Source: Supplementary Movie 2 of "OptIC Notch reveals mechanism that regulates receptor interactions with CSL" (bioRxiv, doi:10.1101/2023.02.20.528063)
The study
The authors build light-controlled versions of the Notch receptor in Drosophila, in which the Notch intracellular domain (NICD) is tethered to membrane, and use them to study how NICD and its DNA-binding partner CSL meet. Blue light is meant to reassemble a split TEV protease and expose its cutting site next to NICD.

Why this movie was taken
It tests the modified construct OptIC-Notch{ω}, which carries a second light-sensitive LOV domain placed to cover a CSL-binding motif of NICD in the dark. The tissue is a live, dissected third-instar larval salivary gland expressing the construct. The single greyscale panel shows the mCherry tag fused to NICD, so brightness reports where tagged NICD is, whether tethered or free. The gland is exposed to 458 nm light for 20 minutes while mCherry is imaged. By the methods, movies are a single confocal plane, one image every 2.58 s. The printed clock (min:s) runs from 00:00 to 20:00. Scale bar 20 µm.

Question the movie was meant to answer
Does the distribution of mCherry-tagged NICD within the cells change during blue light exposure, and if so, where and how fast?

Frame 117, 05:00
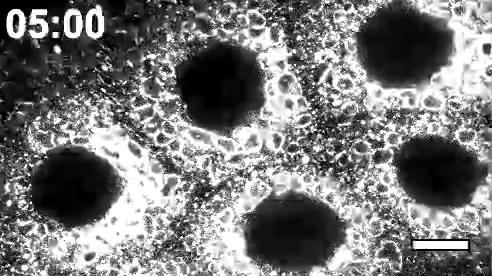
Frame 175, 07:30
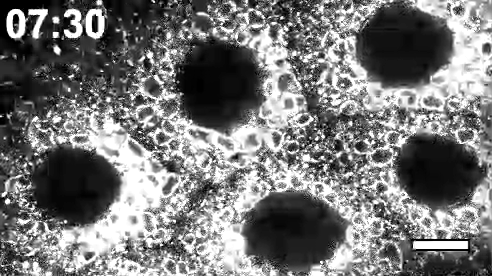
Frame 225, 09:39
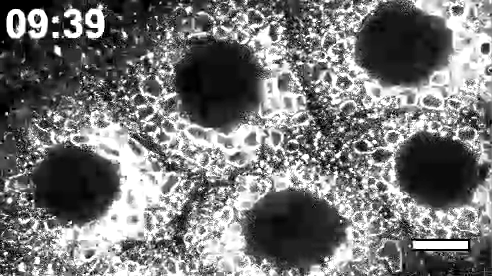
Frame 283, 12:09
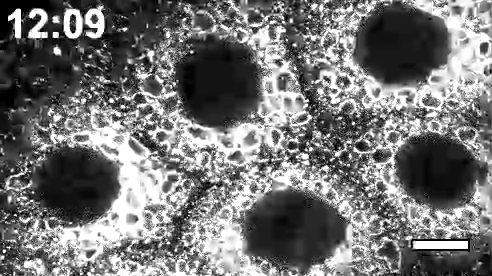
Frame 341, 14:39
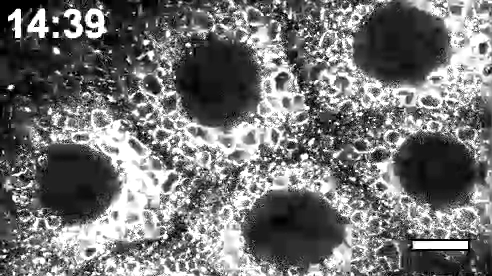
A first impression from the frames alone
Slow, nearly parallel nuclear filling with no plateau, in nuclei that start at different levels. Seen: all five nuclei go from near black to diffuse dark grey. The gain is convincing only after about 5-7 min and is still under way near 20 min. The lowest nucleus starts greyest and ends greyest, yet the gains look similar. Known: LOV photoconversion takes far less than minutes, so a later step should set the pace. Inference: protease reassembly, cutting, import or retention limits entry, and similar gains despite different starting levels hint at a limit shared by the cells. Alternatives are passive entry of an mCherry fragment clipped from NICD in degradative compartments, a light-independent leak in the dissected gland, or out-of-focus haze. The early lag may be partly false, because compression blackens the noisy nuclei after the first frame.

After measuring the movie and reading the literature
Steady nuclear filling is real; shared limit isn't shown
Under blue light the tagged Notch fragment builds up steadily, without levelling off, in all five nuclei for 20 minutes, as the authors already plot beside a flat dark control, while the apparent delay of several minutes cannot be told apart from display clipping and compression, and a limit shared by the cells is not shown.

Notch intracellular domain (NICD) tethered to membranes should be freed when blue light rebuilds a protease and exposes its cutting site. Two things cannot be settled from this movie: when filling begins, and what limits it. What is solid is that all five of five nuclei fill with diffuse mCherry over 20 minutes while the cytoplasm dims by 13%, and none levels off. Saturating curves fitted after 6 minutes prefer time constants of 20 minutes or longer; the lower bootstrap bounds are 10-30 minutes, and a simulated plateau was recovered correctly. One nucleus, the top one, may slow slightly.

The delay is unreliable. A third to nearly two thirds of nuclear pixels start clipped at zero, the codec then darkens them further, and later brightness climbs in keyframe steps. Depending on how the clipped start is treated, the delay runs from almost five minutes to below zero. Adding noise and clipping to Movie 1 lengthened its delay in four of four nuclei. Unaltered, Movie 1 suggests about one minute, like Fig. 1D. 'Parallel' is only approximate: slopes differ 1.55-fold.

Haze is not the main cause: the innermost core gains 29-37 levels in five of five nuclei, as much as the rim. Against this, nuclei shrink 7-25% in the plane and Movie 1 nucleoli brighten a little too, so a contribution remains possible. The authors' dark controls stay flat, but none is supplied as a movie. Target binding and transcription after light show working NICD is freed; some free mCherry is not excluded.

Which step sets the pace is untested. Cutting from a large pool is the simplest reading: light-freed NICD that needs no cutting peaks in ten minutes in fly embryos, though with an engineered import signal. A limit shared by the cells is not shown. In Movie 1, four nuclei in one gland, slopes vary 1.73-fold and follow perinuclear brightness (r 0.73-0.99 by ring; the widest ring is not significant). In Movie 2 five nuclei show no such trend, but its cytoplasm is saturated, so neither side is decided.

The paper already plots this: Fig. 3C shows the near-linear rise at 458 nm with a flat dark control, and Fig. 2G shows the parent construct flattening only after more than an hour. The published version reports the same experiment. The filling is genuine, ordinary and already reported; left over are per-cell slopes and a caution about reading delay from this clipped movie.

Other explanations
1. Light-independent leak: dark mean flat; about 3%. Not testable in this gland itself.
2. Haze or focus drift. For: nuclei shrink 7-25% in area, drift up to about 10 px, 3-Airy pinhole. Against: the central 8-px core gains 29-37 levels in 5 of 5 nuclei, about as much as the rim, while cytoplasm dims; the dark corner falls overall 30 to 26 although it rose briefly to about 41 near 8-9 min; Movie 1 nucleoli stay darker than nucleoplasm, though they too brighten (A 2.8 to 23, B 1 to 9, C 2 to 6, D 5 to 15). A part is possible, most in the left nucleus, which shrinks 25% and has the steepest slope. About 5% as the main cause.
3. Free mCherry clipped in degradative compartments: dark and 496 nm controls oppose a light-independent clip; functional NICD is freed; no immunoblot found. About 7% as the main cause.
4. Import or retention as the slow step rather than cutting: compatible with every measurement here; about 25%, with about 20% undecided or mixed.
5. Biological lag of about 1 min (CRY/CIBN assembly): compatible with Movie 1 and Fig. 1D; Fig. 3C shows little lag for 458 nm. Longer lag is not measurable here.

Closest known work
Nearest: PMC10309584 (opened at passages), the published version: same constructs, movie and time courses; nothing is left as new except per-cell slopes and the warning about the movie's clipped start.
PMC8441390 (opened at passages): light-released NICD reaches its maximum in fly embryo nuclei at about 10 min; no proteolysis, engineered import signal, and it plateaus.
PMC11482626 (opened at passages): CRY2/CIBN plus LOV-caged TEV release from plasma membrane; mitochondrial, HEK cells.
PMC9118860 and PMC8313864: listings only, not opened.

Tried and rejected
Drift: tracked discs give the same rise. Duplicate frames: none. Slope versus cytoplasm in Movie 2: negative or none, not significant, saturated. Onset time per nucleus: abandoned, as clipping and keyframe steps dominate. Clipped-Gaussian start: its lags come out negative, so it probably overcorrects; used only to bracket. Dark patch in the lowest nucleus: blocky, may be a nucleolus, not pursued.

